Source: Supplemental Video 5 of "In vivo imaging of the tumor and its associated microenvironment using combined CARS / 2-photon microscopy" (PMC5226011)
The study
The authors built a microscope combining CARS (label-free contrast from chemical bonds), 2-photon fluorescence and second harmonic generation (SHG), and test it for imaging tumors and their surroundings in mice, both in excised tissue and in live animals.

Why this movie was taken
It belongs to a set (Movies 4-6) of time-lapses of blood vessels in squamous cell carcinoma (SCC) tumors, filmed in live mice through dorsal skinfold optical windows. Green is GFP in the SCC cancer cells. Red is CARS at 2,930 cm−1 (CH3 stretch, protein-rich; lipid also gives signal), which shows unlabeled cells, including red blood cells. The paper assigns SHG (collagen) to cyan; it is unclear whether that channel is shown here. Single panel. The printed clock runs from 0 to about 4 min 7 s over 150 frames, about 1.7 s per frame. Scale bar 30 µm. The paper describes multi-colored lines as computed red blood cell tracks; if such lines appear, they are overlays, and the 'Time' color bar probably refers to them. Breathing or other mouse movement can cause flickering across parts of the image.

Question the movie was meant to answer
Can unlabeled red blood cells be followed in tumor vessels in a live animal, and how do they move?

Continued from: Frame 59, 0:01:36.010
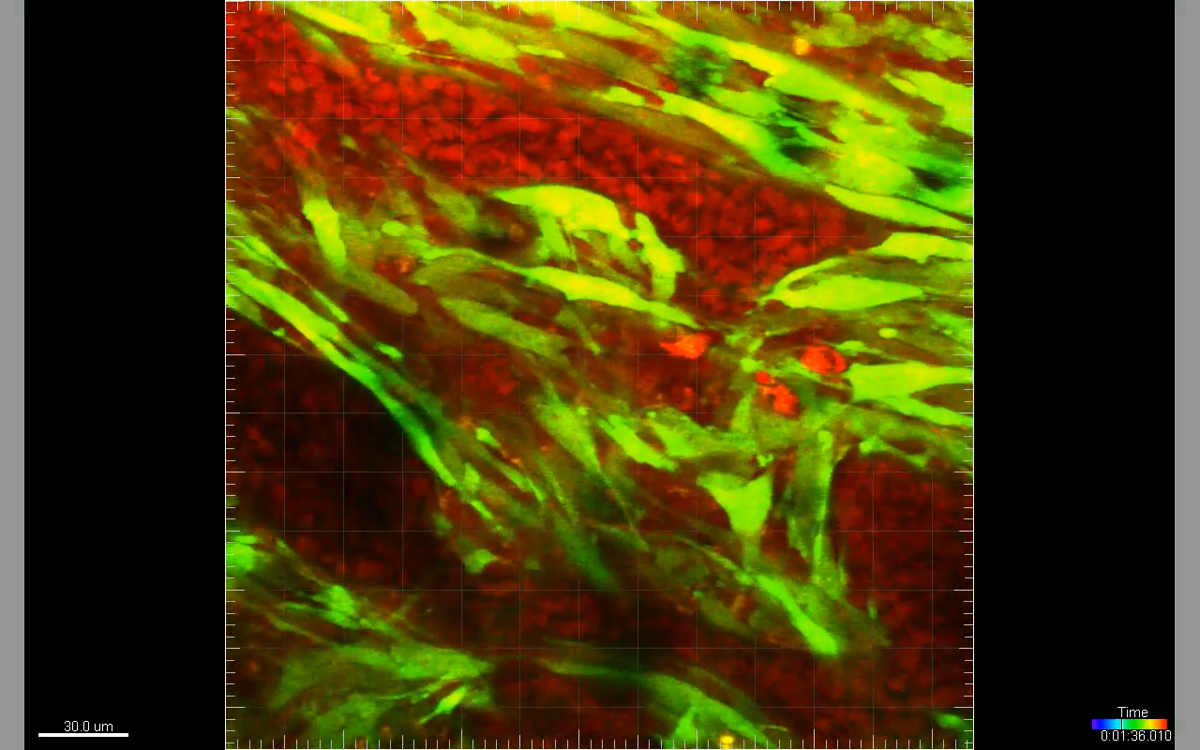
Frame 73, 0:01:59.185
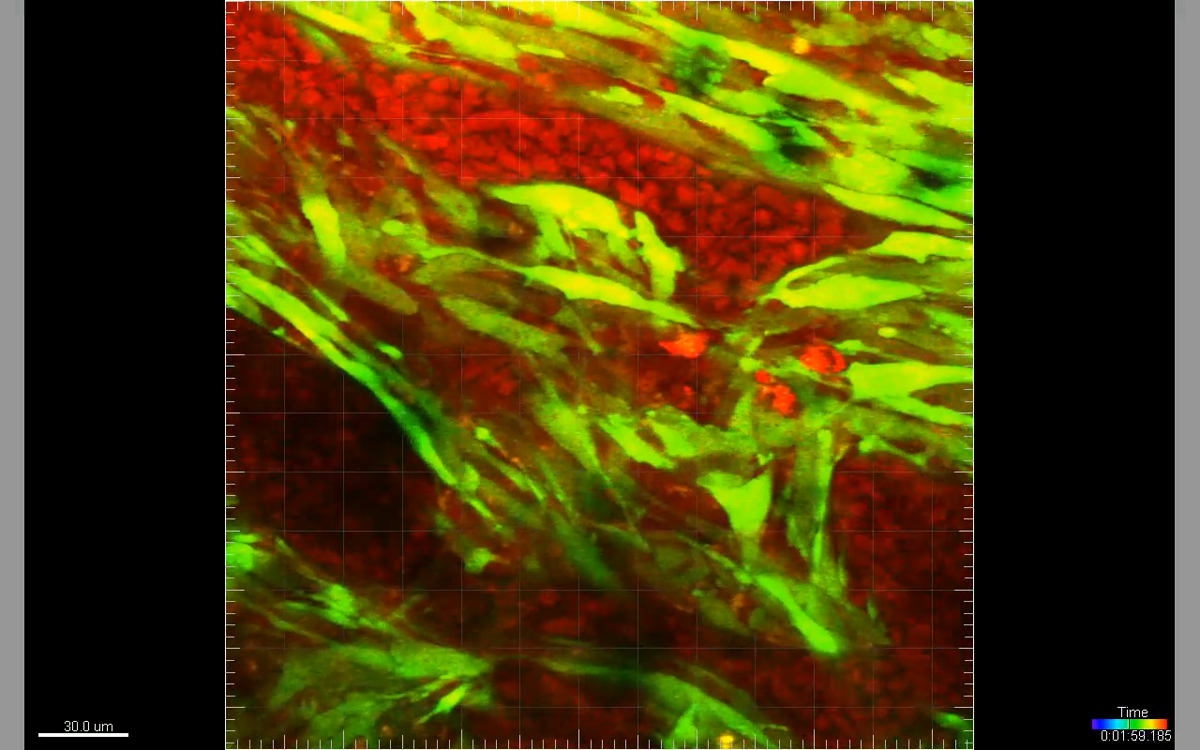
The reversed flow gathers speed. In the middle of the large vessel red cells move toward the broad end at about 0.15–0.25 µm/s, and at the broad end at about 0.4 µm/s, while those near the taper shift less than 0.1 µm/s. Beyond the rod-like cancer cell the return flow reaches about 1.2 µm/s, and below the long strand about 0.2–0.3 µm/s. Because every channel speeds up together, a common change in driving pressure is likelier than separate events in each vessel.

At 1:59 many red cells show as separate, often elongated bodies with thin dark gaps, probably plasma. As the column moves and cells turn, different faces and gaps come into view, so this need not mean looser packing. Outlines along the far vessel edge also change at the end, a brief shift of tissue depth.

The compact body beyond the vessel and the dim body in the dark pocket stay in place, with no visible throughflow in the pocket. The large bright cells do not migrate.

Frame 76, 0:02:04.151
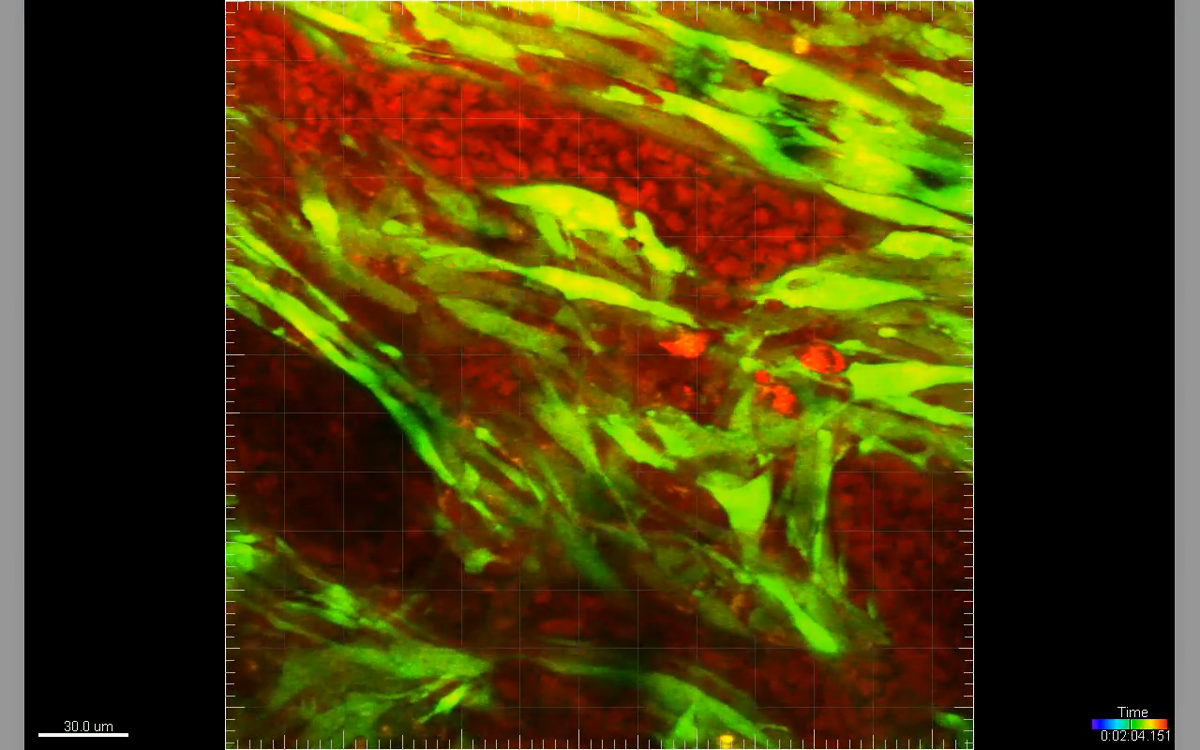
Reversed flow continues without a break. Red cells in the large vessel move from the taper side toward the broad end at roughly 0.1–0.25 µm/s in the middle and 0.3–0.4 µm/s at the broad end, and those beyond the rod-like cancer cell at about 1.7 µm/s. The packed column shifts by less than half a micrometer per step in its middle section, so neighbors travel together rather than shuffle at random, and individual cells can be followed across these views.

More of the cells look rounded by the end, perhaps discs turned toward face-on as they creep past one another.

In the last step the branch of cancer cell beside the arched one loses its lower end, the dark pocket fills partly with GFP signal, and an outline at the vessel's taper spreads. Such simultaneous changes, confined to one strip of tissue, are too fast for crawling and fit another breath.

The large bright cells and the compact body beyond the vessel stay in place.

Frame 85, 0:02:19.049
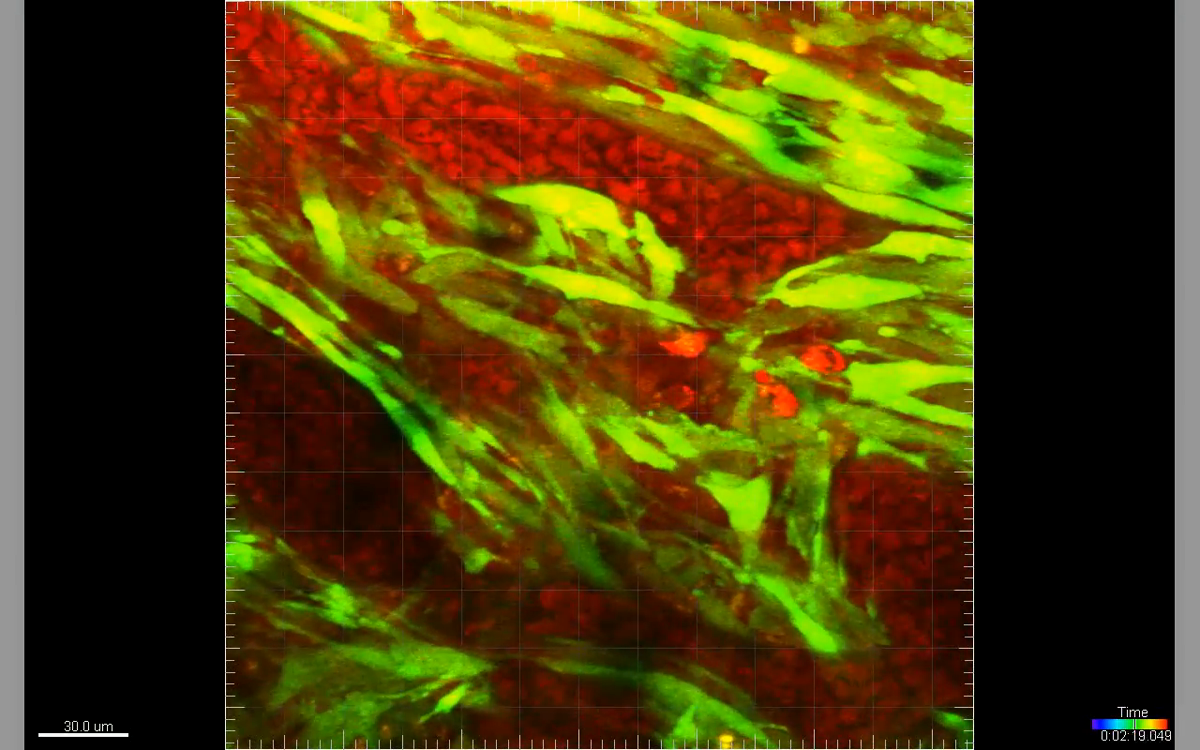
The reversed flow quickens further. Red cells in the middle of the large vessel move toward the broad end at about 0.2–0.3 µm/s and at the broad end at about 0.5 µm/s. Beyond the rod-like cancer cell they move at about 1.6 µm/s and below the long strand at about 0.3–0.5 µm/s. Near the taper they still shift only about 0.1 µm/s, so this end of the vessel is the most stagnant. Blood could enter there from above or below the imaging plane, or the plane may graze the slow layer near the wall.

Many red cells near the taper look drawn out, with narrow dark gaps, probably plasma, and some lie side by side in short rows. Discs tilted edge-on, crowding, or early rouleaux, the coin-like stacks that red cells form in slow blood in many mammals, all fit. At this speed motion smear does not.

The faint cell below the large bright ones changes look at 2:19, as a breath crosses that strip of tissue. The bright cells and the compact body stay put.

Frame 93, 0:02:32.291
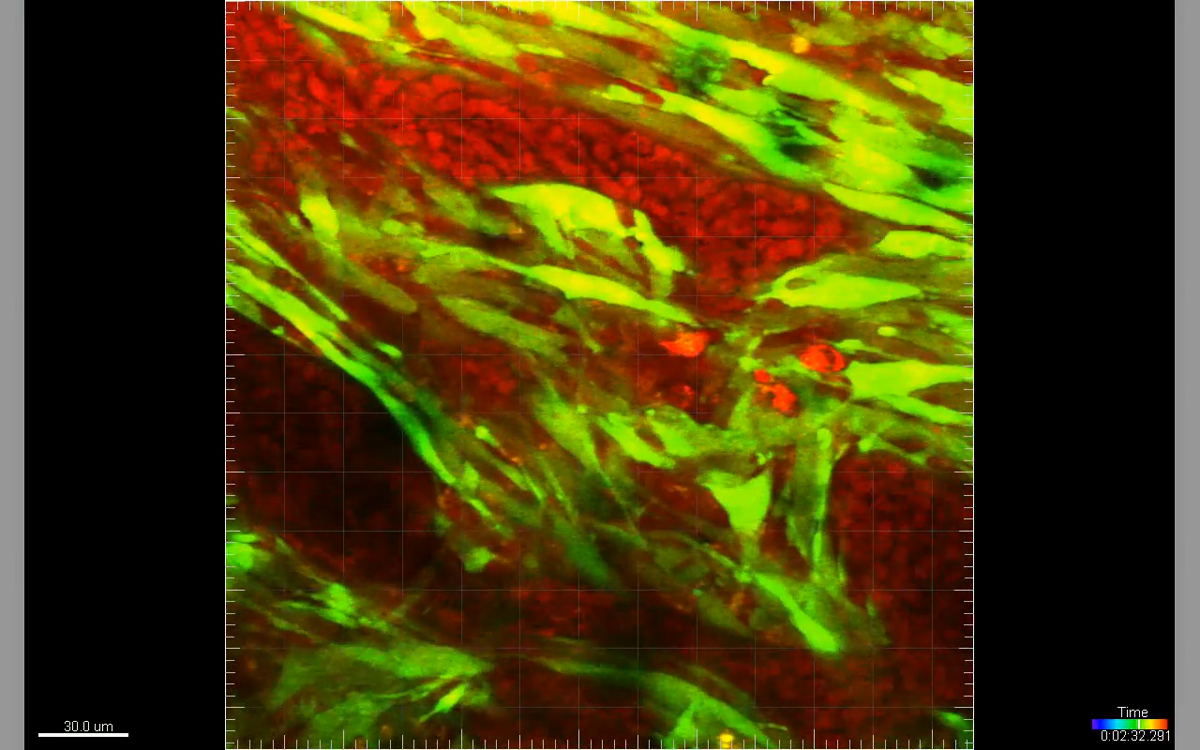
Reversed flow reaches about 2 µm/s beyond the rod-like cancer cell, nearly the speed seen in the opposite direction at the start. Red cells in the middle of the large vessel move toward the broad end at about 0.25–0.4 µm/s, and below the long strand at about 0.4–0.7 µm/s.

Across the large vessel the motion is nearly uniform over the central 20–25 µm and slower along the edge beside the arched cancer cell. Such a blunt profile is expected when tightly packed red cells travel as a plug and shear is confined to the margin. Many cells are drawn out along the vessel by 2:32; discs seen edge-on, aligned by weak shear, or early stacks still fit.

At 2:24 GFP cancer cells below the vessel change outline together, but most recover by the next view, so this is a brief tissue movement, probably a breath. The faint cell below the large bright ones keeps its place and overall form. The body in the notch and the large bright cells also stay.

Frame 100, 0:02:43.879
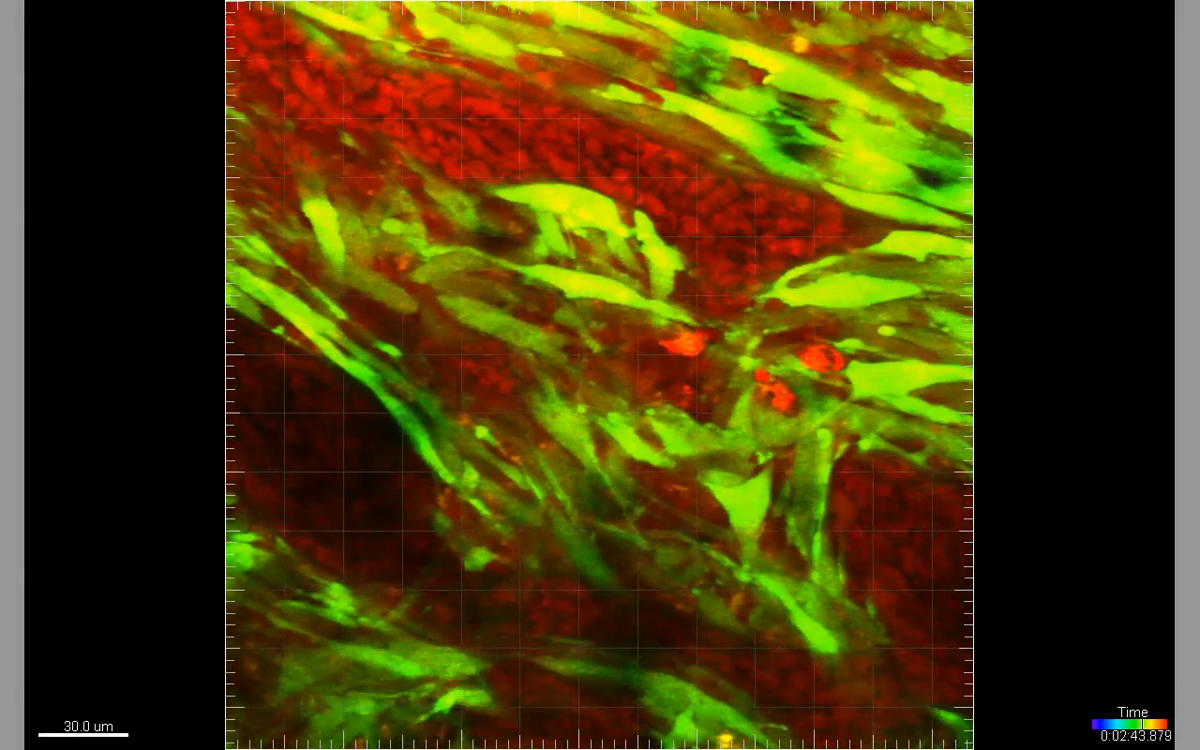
Reversed flow slackens briefly in all the vessels at once. Beyond the rod-like cancer cell it falls from about 2.1 to 1.3 µm/s, below the long cancer-cell strand from about 0.5–0.7 to about 0.35 µm/s, and in the middle of the large vessel to about 0.15–0.3 µm/s. The direction does not change. A dip shared by separate channels again points to a common driving pressure, whose cause lies outside the field.

The dim areas carry red cells in ordered motion while the cancer cells beside them stay fixed, so these are certainly perfused channels. Their weak CARS signal may reflect greater depth or light loss in the tissue above.

In the large vessel many cells near the taper are drawn out, lie at varied angles and show clear dark gaps between them. Slow turning and crowding can explain this.

A strip of tissue also shifts depth briefly, so the arched cell's lower branches and then the rod-like cell change outline. The large bright cells keep their places.

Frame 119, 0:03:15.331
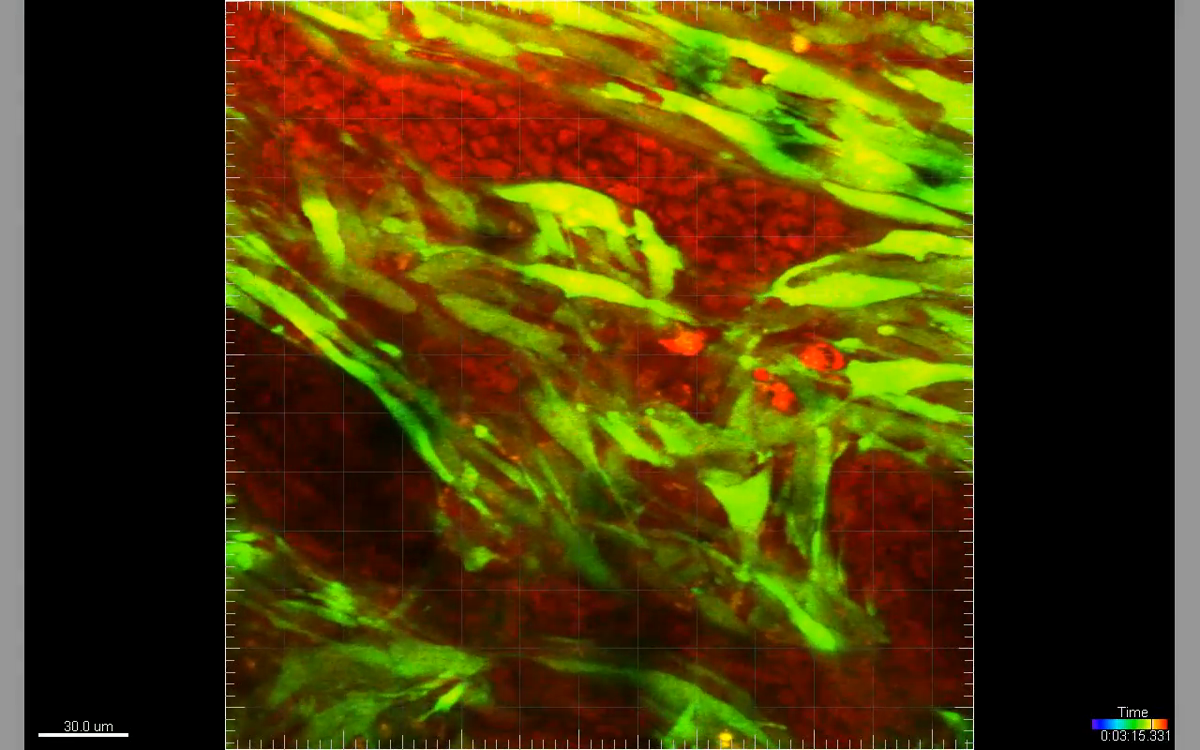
Reversed flow recovers and is sustained. Red cells in the middle of the large vessel move toward the broad end at about 0.2–0.4 µm/s, and at the broad end at about 0.6–0.7 µm/s. Beyond the rod-like cancer cell they move at about 2.2 µm/s, and below the long strand at about 0.4–0.7 µm/s. One rounded red cell passing above the arched cancer cell can be followed for nearly half a minute, covering roughly 10 µm with a dark, probably plasma-filled gap travelling beside it. Such unlabeled cells can therefore serve as flow markers.

Closer to the taper, cells shift less than 0.1–0.2 µm/s and slowly change outline, some rounded and some oval, as discs would when they turn while creeping past one another.

The arched cancer cell, its branches and the long strand hold their outlines apart from brief breathing jerks. The roundest large bright cell again changes its dark internal pattern without migrating, and the dim body in the pocket stays, still without visible throughflow.

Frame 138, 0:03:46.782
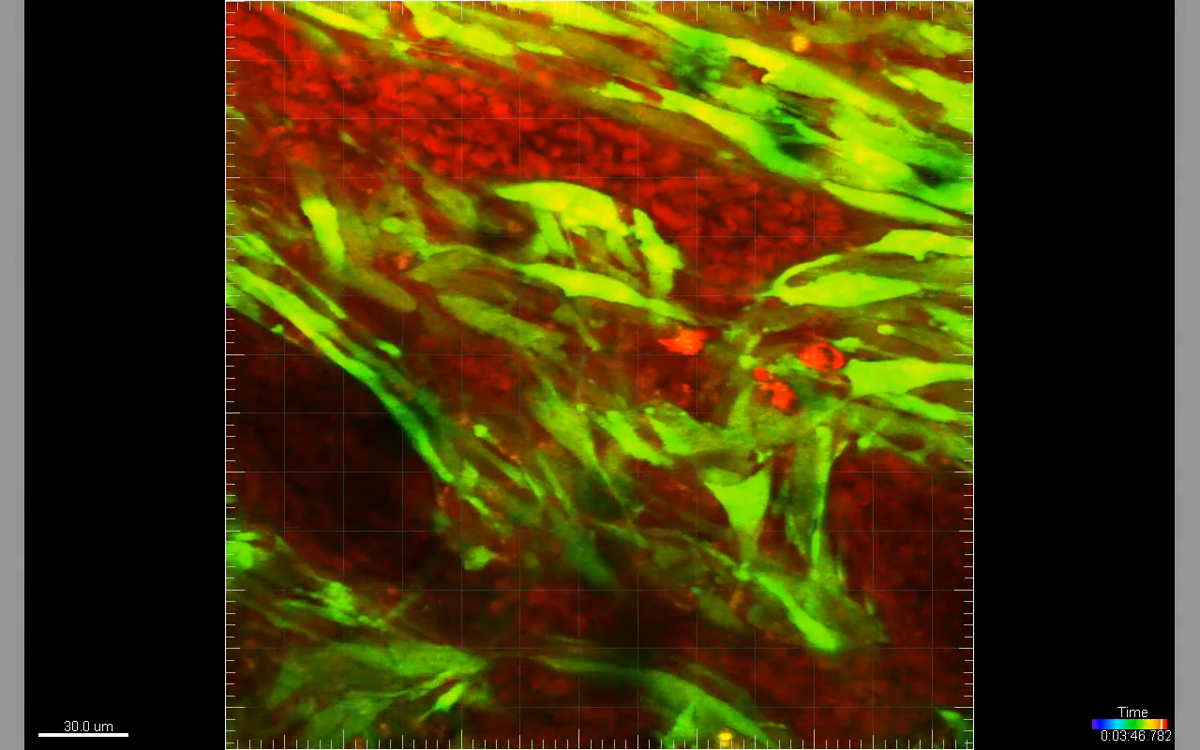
Reversed flow strengthens again. Below the long cancer-cell strand, red cells speed up almost threefold, from about 0.7 to 1.9 µm/s. Beyond the rod-like cancer cell they reach about 2.7 µm/s, at least as fast as in the opposite direction at the start. In the middle of the large vessel they move toward the broad end at about 0.4 µm/s and at the broad end at about 0.9 µm/s. The channels do not gain equally, so local resistance, perhaps from packing or branch geometry, probably shapes how much each receives.

Above the arched cancer cell, oval cells and small groups are separated by dark, probably plasma-filled gaps. These gaps travel with the cells, and the share of dark space shows no clear rise between 3:15 and 3:46. Passing stretches of looser and tighter packing explain the view better than a lasting fall in hematocrit or new clumping.

The large bright cells stay put; the roundest still shows dark patches inside. The dim body in the pocket also remains, consistent with a position outside flowing blood.

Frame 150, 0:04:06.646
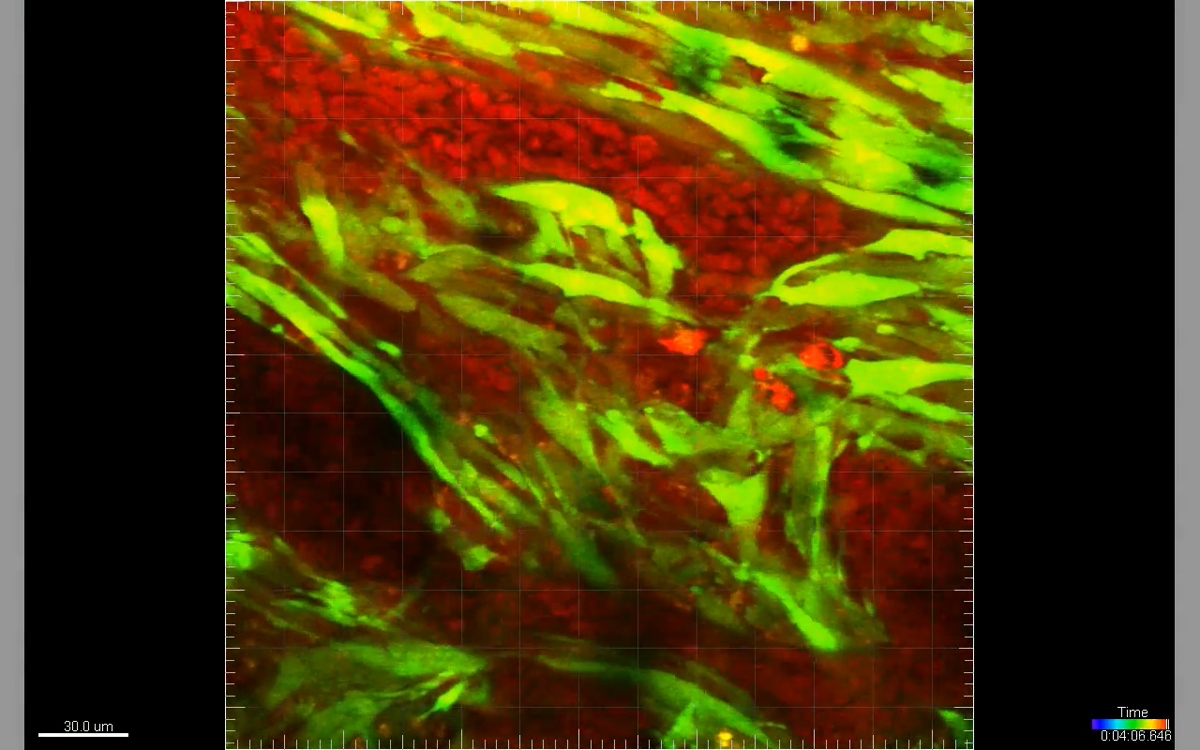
Red cells are still flowing in the reversed direction at the end. In the middle of the large vessel they move toward the broad end at about 0.4 µm/s and at the broad end at about 0.8–1 µm/s; beyond the rod-like cancer cell they move at about 2.6 µm/s and below the long strand at about 0.5–1.6 µm/s. From about 3:55 a rounded body of roughly red-cell size can be followed along the far edge of the large vessel. It advances about 6 µm toward the broad end in some 12 s, so it travels with the stream rather than being held back at the wall.

In the last view the triangular cancer cell turns blunt as a strip of tissue shifts depth, a breath rather than crawling. The large bright cells never migrate.

CARS thus lets unlabeled red cells be followed in a living tumor. Blood here ran slowly one way, nearly stopped after about a minute, and then ran the other way for the rest of the four minutes. Stopped or reversed flow is a recognized behavior of tumor venules in window chambers (PMC2033822).

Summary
Squamous carcinoma cells depend on nearby vessels for oxygen, and red cell movement sets that delivery. Here spindle-shaped GFP cancer cells flank a vessel about 25–35 µm wide, widening to about 40 µm before its taper, packed with red cells visible by CARS without a label. Dimmer grainy areas are further perfused channels. Blood was slow throughout, and its direction reversed. At the start, red cells in the middle of the large vessel crept toward the taper at about 0.1–0.25 µm/s, and those beyond the rod-like cancer cell moved in the same sense at about 2–2.5 µm/s. Flow faded over the first minute. The large vessel turned at about 0:35–0:45, the channel beyond the rod-like cell at about 1:10–1:15, and those below the long strand by about 1:35. Reversed flow then quickened, with a brief shared dip at 2:32–2:44, to about 0.4 µm/s in the middle of the large vessel, 0.9 µm/s at its broad end and 2.7 µm/s in the fastest channel. Near the taper cells hardly moved. Cancer cells and the large bright stromal or immune cells did not visibly migrate; brief outline changes, confined to one strip of tissue and recurring about every 2.6 s, are probably breaths.

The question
The movie answers it: yes. Unlabeled red cells can be resolved and followed, because in the large vessel they move a fraction of a cell diameter per 1.7 s frame and neighbors travel together. Most sampled spots there could be followed forward and back for about 30 s, for example the rounded cell above the arched cancer cell (about 10 µm between 2:47 and 3:14). No computed tracks are drawn. The motion is slow, nearly a plug across the large vessel, uneven between channels, and it reverses. Fixed cancer cells rule out tissue sliding. Only the fastest channel, where steps approach a cell diameter, is less certain in exact speed. Stopped or reversed flow lasting more than 5 s is recognized in tumor venules in window chambers (PMC2033822).

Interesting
1. All visible channels reversed within about a minute of each other. A swing in the pressure difference across the local network is the likeliest cause, from a change in a feeding or draining vessel, anesthesia, or pressure under the window. Confidence is high in the reversal, low in its cause. A wider field with labeled plasma, arterial pressure recording and longer filming would test this.

2. Speed in the large vessel rises from near zero at the taper to almost 1 µm/s at the broad end. Blood may join from outside the imaging plane, or the plane may graze the slow layer near the wall. Confidence is high in the gradient, low in the explanation. Fast volume imaging with labeled endothelium would decide.

3. Red-cell-sized bodies stay in the edge notch and near the taper while the column beside them reverses. They could be trapped in sheltered pockets or lie outside the vessel after leakage. Confidence is high that the notch body stays, moderate for the one near the taper, low on location. Labeled endothelium and plasma dextran would test this.

